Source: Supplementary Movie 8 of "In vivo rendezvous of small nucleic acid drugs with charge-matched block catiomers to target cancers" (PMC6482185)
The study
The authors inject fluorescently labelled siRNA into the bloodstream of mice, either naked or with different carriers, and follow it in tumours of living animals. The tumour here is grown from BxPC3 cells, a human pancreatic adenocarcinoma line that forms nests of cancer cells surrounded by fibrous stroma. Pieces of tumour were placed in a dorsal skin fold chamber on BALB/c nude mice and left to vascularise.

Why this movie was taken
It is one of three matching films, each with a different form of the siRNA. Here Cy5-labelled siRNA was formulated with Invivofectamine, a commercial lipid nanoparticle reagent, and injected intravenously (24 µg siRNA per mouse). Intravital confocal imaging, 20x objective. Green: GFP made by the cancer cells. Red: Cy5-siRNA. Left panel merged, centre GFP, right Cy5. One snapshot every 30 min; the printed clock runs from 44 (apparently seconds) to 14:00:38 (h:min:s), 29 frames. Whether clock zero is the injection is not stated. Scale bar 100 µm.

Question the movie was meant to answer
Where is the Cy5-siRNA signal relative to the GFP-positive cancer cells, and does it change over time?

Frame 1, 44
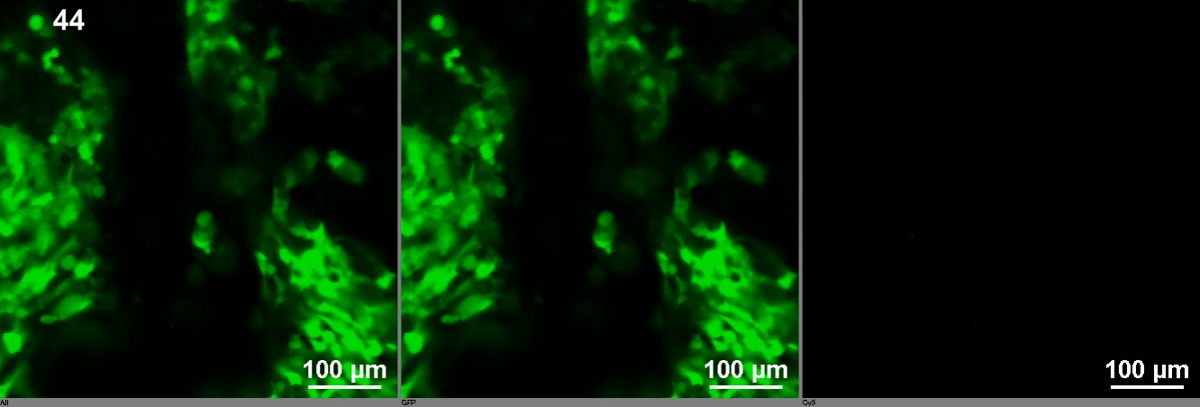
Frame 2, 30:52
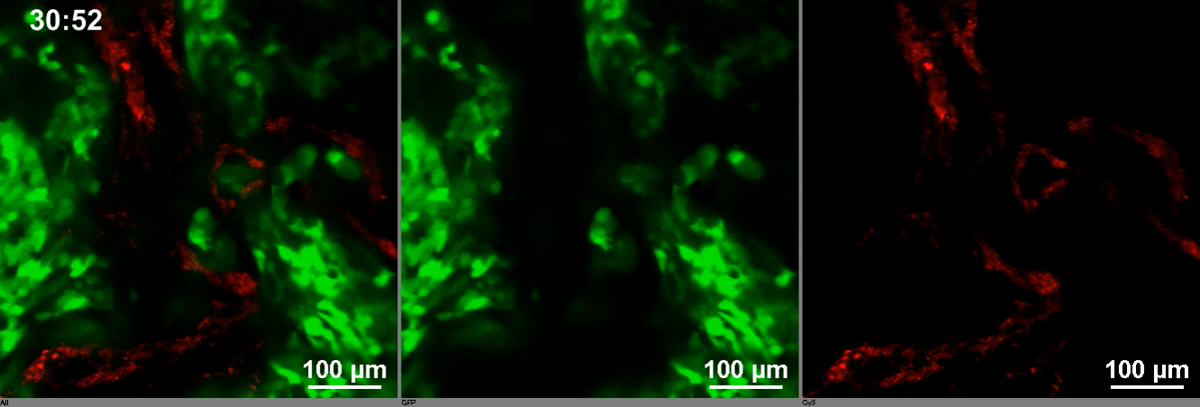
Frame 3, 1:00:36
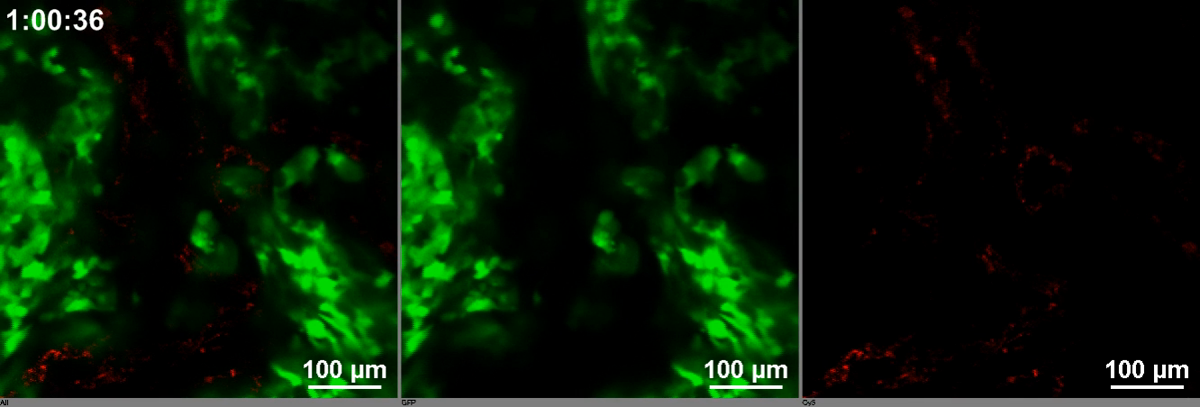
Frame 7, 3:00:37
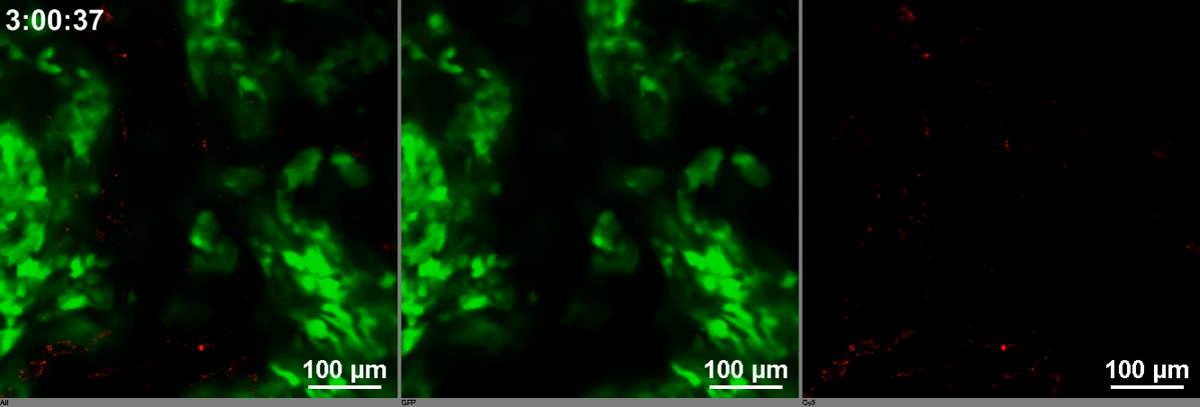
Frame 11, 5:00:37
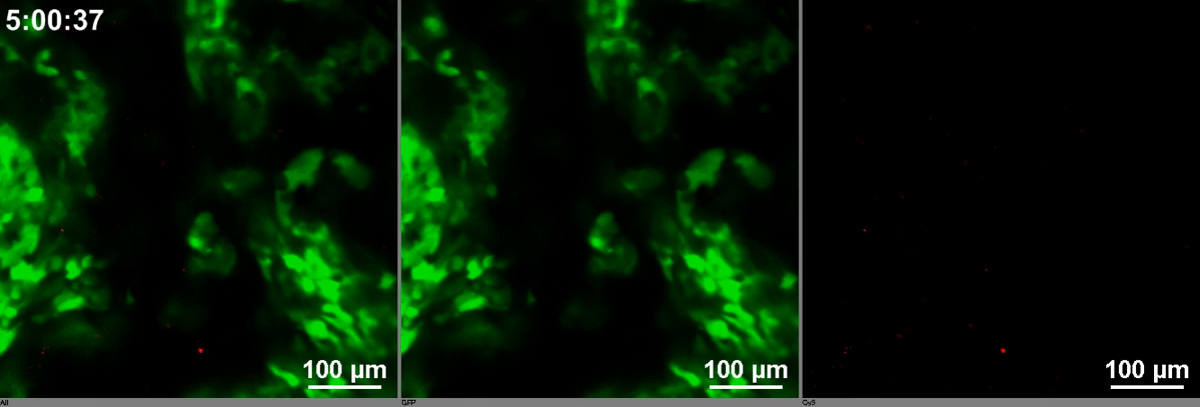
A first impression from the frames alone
Field-wide rise in puncta brightness to 2:00, then a shared drop within one half-hour. Frames: from 1:00 to 2:00 separate Cy5 deposits, including two patches near the right nest, become brighter and more compact. By 2:30 most of them have dimmed together. GFP hardly changes from 2:00 to 2:30, and the long-lived lower-branch spot stays bright. Inference: a shared carrier process could cause this, such as Cy5 dequenching as packed particles open or are taken into endosomes, followed by dye release or detachment. The notes describe staged loss, but a rise shared across sites points to particle chemistry rather than to local detachment events. Established: densely packed Cy5 can self-quench. A change in far-red detection or focus is the main rival.

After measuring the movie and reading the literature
Vessel dye loss without sign of particle opening
In one film of one lipid-particle siRNA injection the dye along presumed vessels fell in 41 of 43 image tiles between 2:00 and 2:30, but there was no shared brightening before it, and a steady loss plus a frame-to-frame fluctuation of a size also seen in the carrier-free film is enough to account for the step, although its cause was not tested.

Not testable first: the film has one plane, a Cy5 background clipped to black, no lipid label and no repeat LNP animal, so the cause of any step cannot be established.

The first reader saw deposits brighten together from 1:00 to 2:00 and dim together by 2:30, and proposed particles opening. The dimming is there: Cy5 falls 56%, and 41 of 43 tiles drop below 0.8. The shared rise is not. From 1:00 to 2:00 four of nine regions lose signal, one is flat and four gain. There is a majority rise to 1:30 (48 of 66 matched spots by the 73% measured) and single peaks in the right-hand patches do brighten, but the second half-hour is flat and compactness does not change.

Is the step special? A steady decay with a half-time of 0.86 h already predicts a fall to 0.67 per half-hour; the excess is about another 0.66. The naked-siRNA film, with no particle to open, shows interval changes of -0.39 log units or lower in 4 of 30 intervals, and they reverse. One of its 29 tile transitions (0.40) is about as deep as the LNP step (0.37), against 2 of 7 in the LNP film at 0.44 or less. Its steps go weakly with GFP, which suggests focus or detection.

The evidence against a purely instrumental drop is clear too. Brightness-matched peaks fall to 0.38 to 0.62 in the LNP step but only 0.66 to 0.88 in the deepest naked one. LNP Cy5 does not recover when GFP does, its correlation with GFP is not significant, and in the uPIC film bright peaks hardly step. So I read ordinary lasting loss plus fluctuation (65%), leave a real synchronous loss at 25%, and give dequenching 5%.

Off-route puncta remain: signal outside the 0:30 mask rises from 17 to 62 k while signal inside goes from 233 to 219 k, in five of five mask definitions. It fits perivascular deposits like those of liposomes in PMC10674452, but no marker shows where these puncta lie.

The source paper prints the loss of vessel-route dye at 0.5, 2, 6 and 10 h (Supplementary Fig. 11c). Its LNP curve is from inside a nest, so this time course is not plotted, and its claim that LNP hardly enters nests is unaffected. What survives of the finding is that printed loss.

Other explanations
1. Dequenching as particles open, then dye release (first reader): about 5%, untested (no lipid label or FRET pair). For: majority rise from 1:00 to 1:30; single peaks brighten to 2:00; Cy5 self-quenching when packed is established. Against: 4 of 9 regions lose signal from 1:00 to 2:00 and 1 is flat; the rise is flat after 1:30; the largest relative rises are where little signal lay at 0:30.
2. A real synchronous biological loss at 2:00 to 2:30 (detachment, breakdown, end of supply from blood): about 25%. For: signal never returns; peaks fall more than in the naked step; GFP barely changes; regional ratios differ (lower-left 0.56, ring 0.26). Against: a similar step at 3:00 to 3:30, and the excess over steady decay is only about x0.66.
3. Purely instrumental drop: about 5%. Against: no recovery, brightness-matched peak comparison.
4. Lateral drift: rejected, zero shift. A small axial shift is part of the best explanation and untestable.
5. Video coding: rejected, merged and Cy5 panels agree.
6. Bleaching alone: unlikely, naked puncta persist for 16 h under the same 30 min interval; laser settings of the films are not known to match.

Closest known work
PMC6482185 (source, opened): same film, prints the loss at coarse times; leaves the 30 min course undescribed. PMC10674452 (opened, passages): intravital imaging of 4T1 tumours, liposomes form local perivascular deposits (microleakages), with or without neutrophils, and PLGA particles form clusters at vessel walls; this is the nearest known result for the off-route puncta. Same: particle deposits beside tumour vessels. Differs: other carriers and tumour, cells labelled there. PMC9960641 (opened, passages): albumin nanoparticles cross tumour endothelium and appear in parenchyma from 0.5 h. PMC11884593 (opened, passages): siRNA LNP in mouse liver taken up by Kupffer cells, free siRNA transient. PMC5472168 (abstract only): temporal intensity drift and its correction. What is left as new: at most the half-hour time course of Invivofectamine signal in this one film. Seven searches, limited in reach, gave no report of synchronous LNP dequenching on tumour vessels.

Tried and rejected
Shared rise by region, tile and matched spot: rejected for the full hour, partly true for 1:00 to 1:30. Rising compactness: rejected. Lateral drift and codec: rejected. Cy5 background as detector reference: uninformative, clipped. Gain and offset model: good on regions (0.10), poor on tiles, suggestive only. GFP as proxy: significant only in the naked film. Brightness-matched peaks against the naked step: came out against a purely instrumental drop and lowered my earlier artefact reading. My earlier wording that naked steps are just as large holds for tile medians in 1 of 29 transitions, not for bright peaks. uPIC steps: weak support only.

